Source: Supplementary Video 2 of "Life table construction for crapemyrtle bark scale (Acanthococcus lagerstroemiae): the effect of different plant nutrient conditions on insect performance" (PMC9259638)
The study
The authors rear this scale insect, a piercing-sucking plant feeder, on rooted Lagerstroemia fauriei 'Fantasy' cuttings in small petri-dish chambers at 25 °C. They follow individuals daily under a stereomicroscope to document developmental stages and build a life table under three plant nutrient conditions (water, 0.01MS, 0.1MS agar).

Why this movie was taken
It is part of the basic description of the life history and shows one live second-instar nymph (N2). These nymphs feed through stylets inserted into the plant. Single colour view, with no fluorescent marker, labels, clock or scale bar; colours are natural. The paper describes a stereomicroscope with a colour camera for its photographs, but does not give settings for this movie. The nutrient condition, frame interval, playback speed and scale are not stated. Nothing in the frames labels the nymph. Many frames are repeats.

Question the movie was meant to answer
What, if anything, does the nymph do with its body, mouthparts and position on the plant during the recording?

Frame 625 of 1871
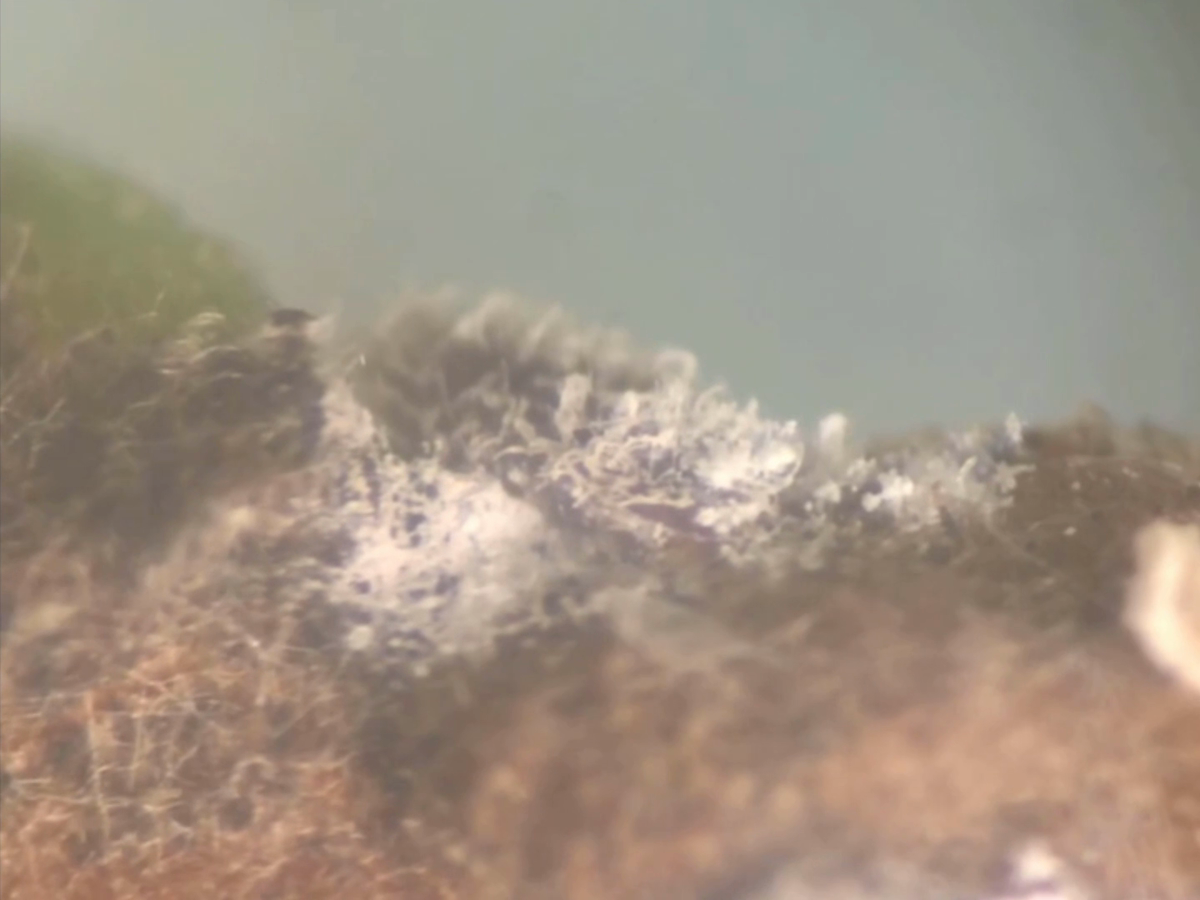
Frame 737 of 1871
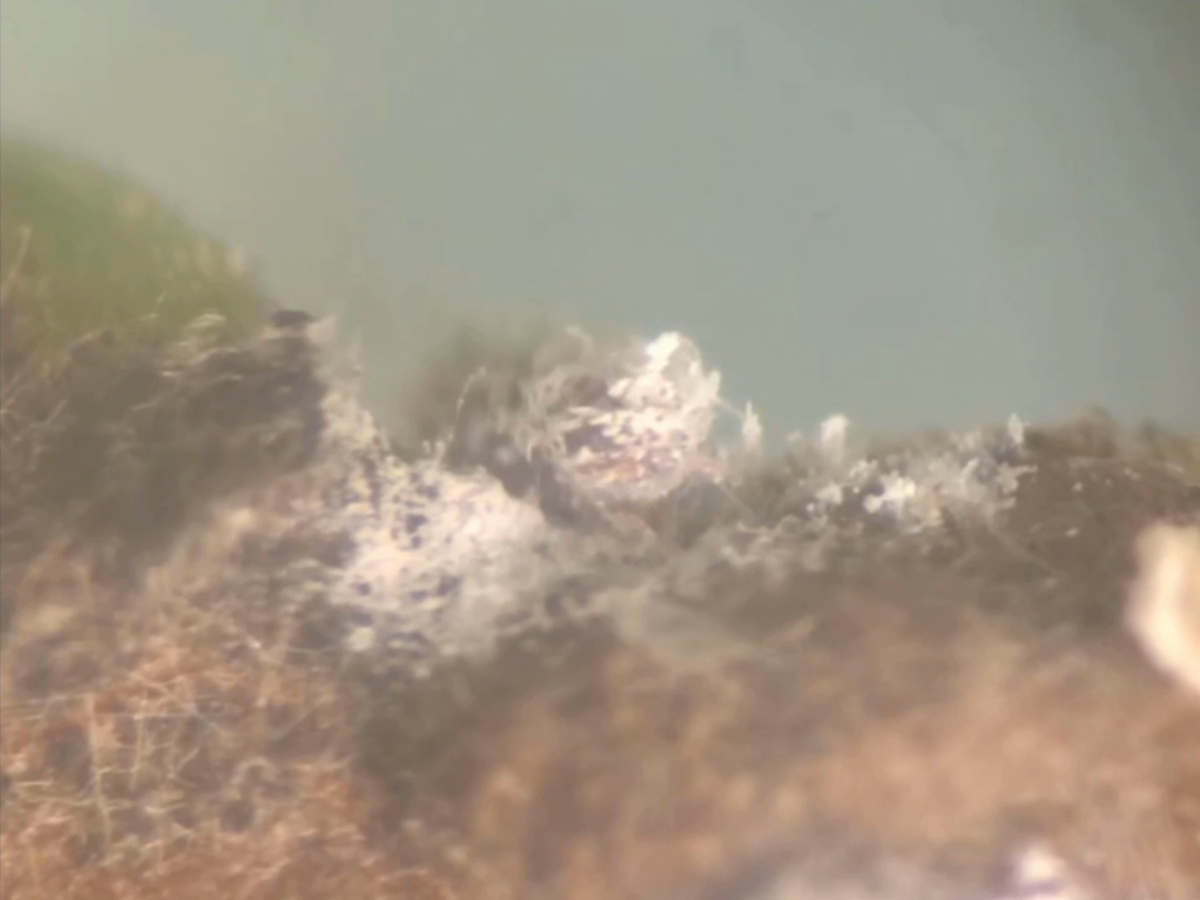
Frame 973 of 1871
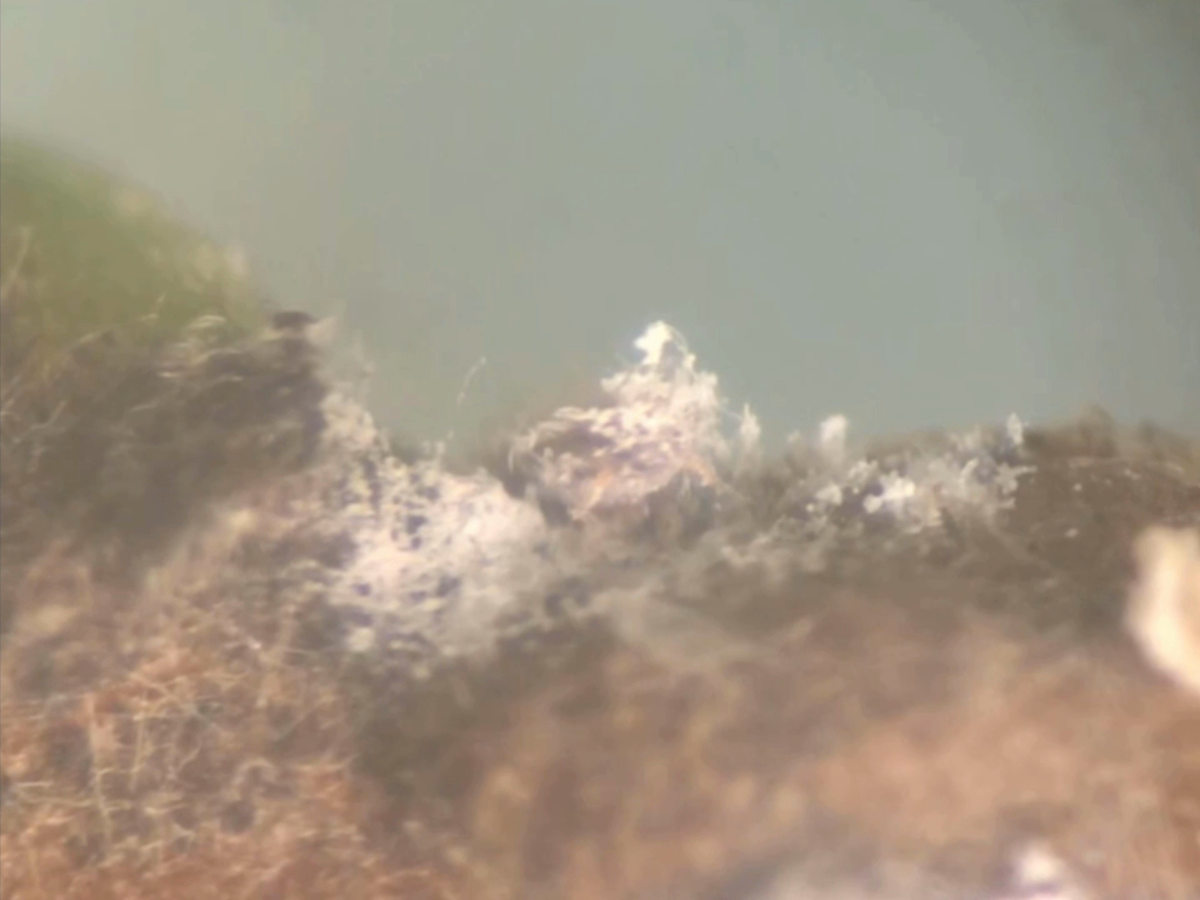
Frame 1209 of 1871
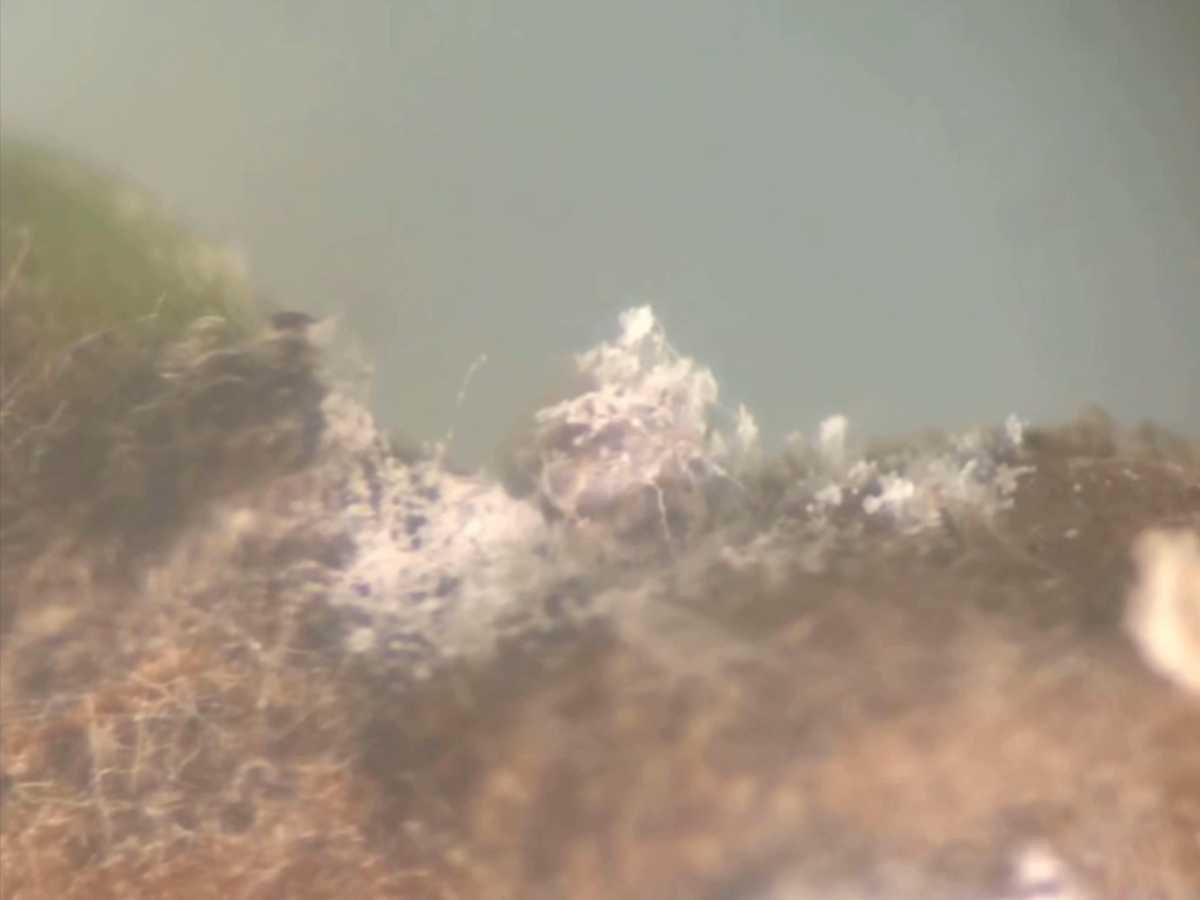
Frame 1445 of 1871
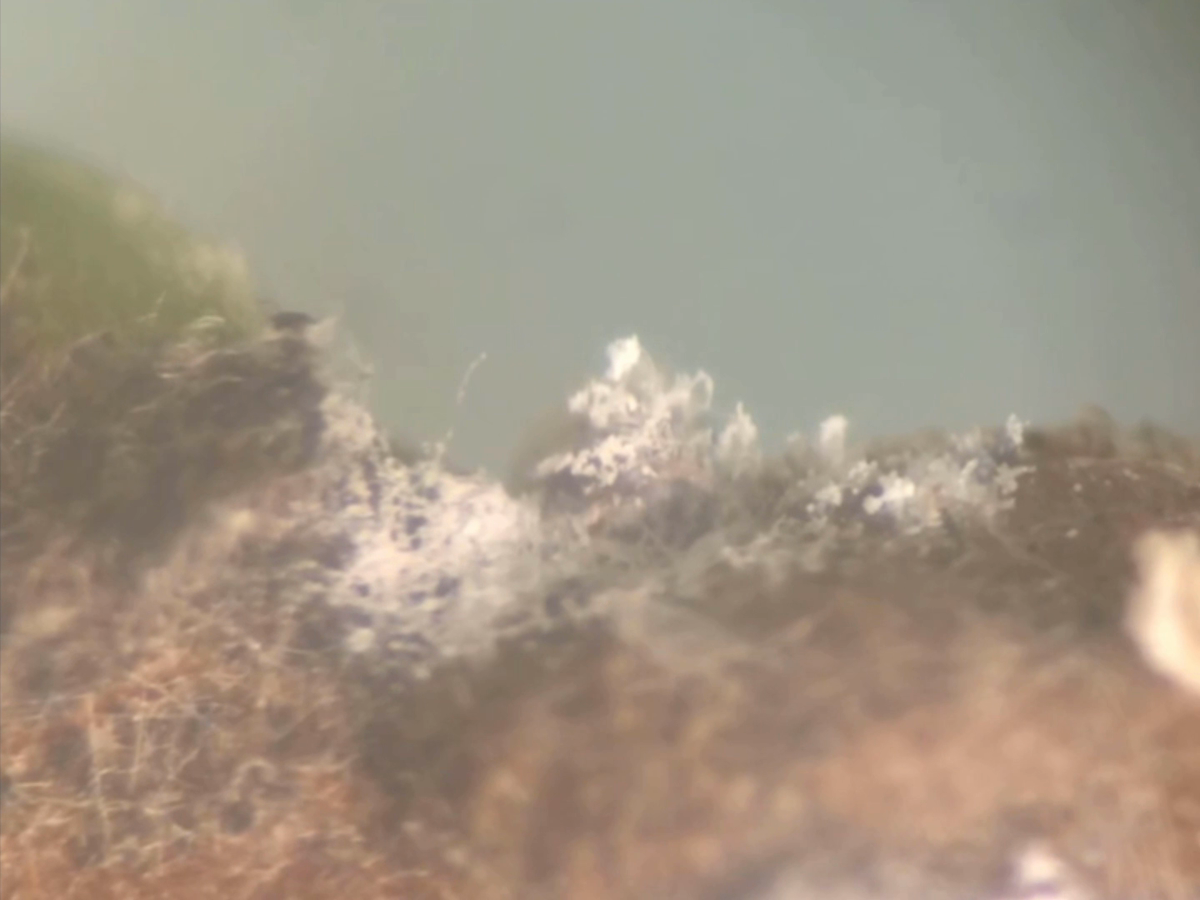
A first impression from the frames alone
A slow net rise underlies the rocking and ends in an abrupt collapse before departure. Seen: in the sampled close-ups the crest tuft gets higher and more upright, stepwise, from just after the pivot to about 1228-1388, then is clearly lower at 1442-1445. The standing thread and waxy patch barely shift. The notes describe separate up-and-down cycles, including drops between samples, but not this trend. Inference: the legs may be jacking one end of the body up in increments against a resisting attachment, with release near the collapse. Flexible stylets or stuck wax could be the attachment. A change of viewing angle as the body turns more end-on is the main alternative.

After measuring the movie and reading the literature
Scale insect raises its body before leaving
In one film, a young bark scale insect jerkily lifts the end of its body nearest the camera on the spot before walking off, perhaps while drawing its long mouthparts out of the bark, and the supposed final collapse is only one of four large dips from which it rises again.

The key test, seeing the stylets leave the bark, cannot be run on this film: they are never visible, there is one camera angle, no clock or scale, and one departing nymph. None of the five other movies shows another departure. What follows concerns one animal.

A second-instar bark scale nymph swings its body round, works on the spot and walks away. The first reader proposed a slow net rise beneath the rocking, ended by an abrupt collapse that might mark release.

The rise is there. The crest tuft climbs from a median of 349 to 298 px between frames 749 and 1398, while bark wax and a stub drift by under 0.2 px. Eight of 12 successive 50-frame steps are upward. A stationary process fitted to the raw record is this steep in 0.4% of trials, and a unit root is rejected; yet a plain random walk of the same steps reaches this net change in 65% of runs, so net displacement alone proves nothing. The rise is mostly before about frame 1058; after 1249 it is not significant (p=0.148). An orange appendage lower on the body climbs with the tuft (correlation 0.92) and more pale underside shows, so the near end is lifted and tipped up. That it is the head is inferred from the paired appendages and from its leading on departure.

A changing view contributes: the tuft moves left, the outline narrows and late focus softens. Significant rise before the blur (801-1249, p=0.011), and an appendage that rises about 65 px, make turning alone unlikely. After 1250 I cannot separate lifting from retreat over the crest.

The collapse does not hold up as an ending. The 54 px drop at 1429-1449 is the largest of four dips over 40 px, and all four recover by 78-123%; the last regains 85% by frame 1465, before the animal passes behind the crest. Sampling at 1442-1445 caught a trough. There is no ratchet: 86 steps up, 86 down, similar in size. A pale thread lost during the 1229-1241 dip looks like wax, and the tuft later goes higher.

The best reading is heaving up over one spot while drawing out the stylets, but cause is untested. The authors' caption says retraction without describing body movement. The nearest paper opened reports a stink bug whose body gradually rises to pull out its stylets. What remains new is only a height trace with dips for one scale nymph. Side-view filming with electrical recording would decide.

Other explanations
1. Change of view or retreat in depth as main cause of the rise (about 20-25%). For: tuft x 669 to 628 px, width 168 to 157 px, tuft blurs after about 1250, appendage-to-tuft gap shrinks from 140-145 to about 123 px. Against: slope stays 7.0 px/100 frames with tuft x, sharpness and width as covariates (descriptive); the rise is significant within 801-1249, before the blur (p=0.011); pure yaw would not lift the appendage about 65 px. Not excluded after 1250, where the trend is also not significant.
2. Freeing legs or wax after the stylets are already out (about 20%). For: strands stretch between body and bark. Against: it stays on one spot then goes quickly; the caption says retraction. Cannot be separated without seeing stylets.
3. Undirected wandering of posture. For: sign-flipped random walk matches the net change in 65% of runs. Against: unit root rejected, raw-series AR(1) null p=0.004. A random walk is disfavoured but one bout cannot show the rise is purposeful.
4. Drift, focus change or splice: excluded in this window; static objects move under 0.3 px, large frame jumps are all before frame 630.
5. Cycles about a constant mean: disfavoured overall (p=0.004), not excluded for 1249-1401 alone (p=0.148).

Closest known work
Nearest opened: PMC7469201 (Erthesina fullo stink bug; passages read): at the end of feeding 'the body gradually raises and pulls out the stylet fascicle'. Same: gradual body rise with withdrawal, stylets seen. Differs: adult stink bug, long rostrum, no measured heaves or dips.
PMC4552766 (Stomaphis aphids; passages read): cites retraction of labium and stylets lasting several minutes; no body-height record.
PMC9224517 (EPG of adult females of this species; passages read): electrical records; no body movement in passages found.
PMC9259638 (source): same event, no kinematics.
Left as new: only a frame-by-frame height record of one scale insect nymph, with its repeated dips and re-lifts. None found for scale insects in eight searches of openly licensed titles and abstracts.

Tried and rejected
First tuft tracker was clipped at y=300; redone with a larger window. Left standing thread as static control: unreliable (SD 1-2 px) because the nymph passes behind it. Ratchet test: no step asymmetry. Random-walk null on net change: not rejected. Thread at 1193-1233 as stylets: not accepted. Lower body edge from the mask: noisy, not relied on. Frame jumps near 1-21, 425-521 and 625 are real disturbances but outside the window.

